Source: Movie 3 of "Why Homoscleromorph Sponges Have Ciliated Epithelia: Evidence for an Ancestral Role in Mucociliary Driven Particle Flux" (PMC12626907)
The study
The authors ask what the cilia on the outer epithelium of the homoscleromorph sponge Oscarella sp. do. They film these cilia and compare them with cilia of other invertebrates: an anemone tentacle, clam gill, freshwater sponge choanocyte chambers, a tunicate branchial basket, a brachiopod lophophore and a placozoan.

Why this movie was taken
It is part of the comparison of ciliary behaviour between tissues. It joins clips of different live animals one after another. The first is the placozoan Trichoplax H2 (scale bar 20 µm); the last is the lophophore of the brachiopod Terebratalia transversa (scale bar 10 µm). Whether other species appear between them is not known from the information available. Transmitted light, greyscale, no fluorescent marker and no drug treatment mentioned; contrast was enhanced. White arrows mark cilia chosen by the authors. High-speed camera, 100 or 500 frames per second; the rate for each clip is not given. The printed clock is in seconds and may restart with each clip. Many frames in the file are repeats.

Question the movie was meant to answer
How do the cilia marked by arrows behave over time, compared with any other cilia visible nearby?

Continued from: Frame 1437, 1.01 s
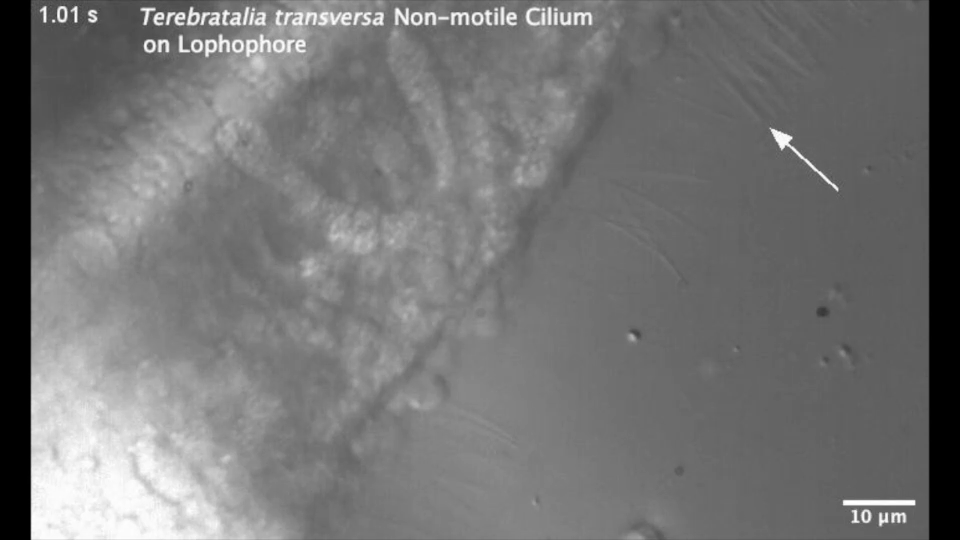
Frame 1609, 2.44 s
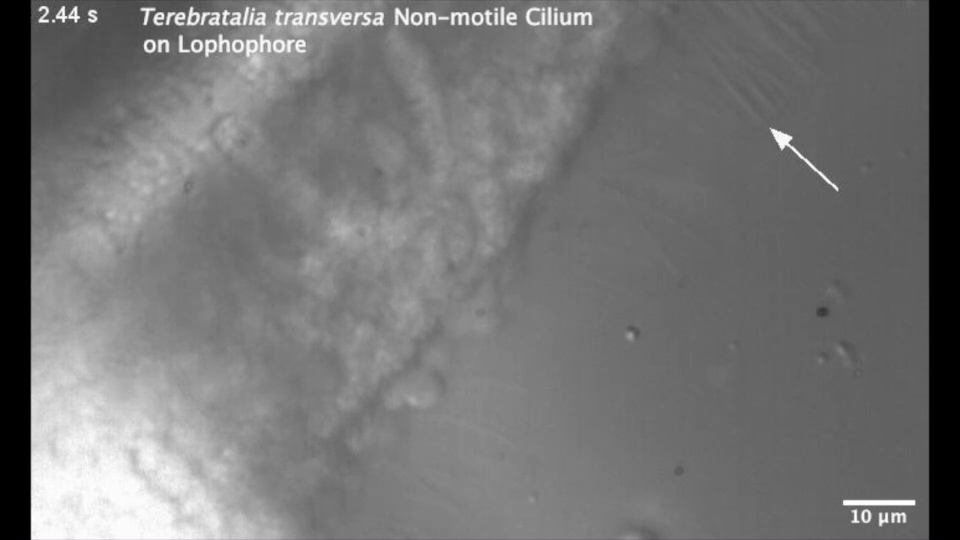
The lophophore's arrowed cilium stays nearly straight at the same angle for 1.4 s, as do the aligned cilia beside it, moving by no more than about 0.2 µm in samples 0.025 s apart. That supports the authors' label. Most curved cilia farther along the edge also keep roughly the same arcs, so my suggestion that their curves meant beating now looks wrong for most of them. One appears to be an exception: between about 1.3 and 1.8 s a curved cilium there straightens and shifts sideways by about 2 µm. That is far slower than the beats in the clam and sponge, so it may be slow bending, passive sway or a change in the depth being seen.

The tissue and many cilia blur, mainly between about 1.5 and 1.75 s, while the tentacle's outline barely shifts. This fits a focus change or slight movement in depth, so the fading is not ciliary retraction.

Unlike the clam, sponge and anemone clips, no neighbour here beats rhythmically. A row of stiff laterofrontal cilia would explain that, since brachiopod laterofrontal zones are known to hold sensory cells [PMC5537927], with beating lateral cilia out of focus or out of view. Temporary ciliary arrest is equally possible. The nearly stationary specks cannot decide, since they may be stuck to glass.

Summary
Motile cilia bend when dynein slides their axonemal microtubules, moving water, food or the whole animal; cilia that hold still may do other work, such as sensing. The movie samples both behaviours in five animals, with the clock restarting for each clip. The *Trichoplax* disc travels at about 26 to 30 µm/s and its tissue turns about 13° by 2.9 s, while stretching about 6% along its path and narrowing about 5% across it, probably driven by unseen lower-epithelium cilia. On the clam gill (0.00–2.98 s), cilia hook, sweep and extend about 11 times per second while two arrowed projections stay straight. In the sponge (0.01–2.98 s), choanocyte flagella change shape many times a second, consistent with pumping, while the arrowed apopyle cilium keeps one gentle arc. On the anemone tentacle (0.00–2.93 s), motile cilia make separate strokes beside a steady long cilium and a thick shaft that tilts once, at 1.15–1.30 s. On the brachiopod lophophore (1.01–2.44 s), the arrowed cilium and those beside it keep their poses as focus fades. Sensing is plausible throughout but untested.

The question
The movie largely answers this for short times. The arrowed cilia hold their shape and angle while nearby cilia change repeatedly in the clam (0.00, 1.70, 2.98 s) and the sponge (0.01, 1.71, 2.98 s). In the anemone the long cilium does the same (0.00, 1.70, 2.93 s), but the thick shaft tilts and its loop closes and reopens at 1.15–1.35 s, probably pushed. The *Trichoplax* cilium is faint, yet mostly keeps its place on the rim to within about 1 µm while cilia beside it probably beat. The lophophore cilium also stays still (1.01–2.44 s), but no neighbour beats rhythmically and one shifts only slowly, so general arrest remains possible. Samples 0.025 s apart could disguise beats faster than 20 per second, and three seconds cannot show permanent immotility.

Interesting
First, the two clam projections stand on adjacent filaments, on the same side of the tip, and point in similar directions, while cilia sweep past both at about 11 per second. This could mean a cell type placed regularly along the gill. Confidence is low to moderate with two examples; mapping many filaments by electron microscopy, and staining for acetylated tubulin and axonemal dynein, would test it.

Second, the anemone's thick shaft tilts and recovers within about 0.2 s while its loop closes and reopens. It may be a hair-cell bundle, with a flexible cilium beside stiff stereovilli, deflected by a passing motile cilium, or a folded stinging thread. Confidence in the movement is high, in its passive cause moderate, in cell identity low. Phalloidin and tubulin staining, then calcium imaging during gentle deflection, would test structure and sensing.

Third, the placozoan's tissue shears at constant area as it turns, lengthening along its direction of travel, and its rotation quickens from about 3 to 5° per second. A translating stage cannot do this, so lower cilia may pull unevenly, or cells may contract across the disc. Confidence in the deformation is high, in the cause low; imaging lower-surface cilia together with cell outlines would separate these.

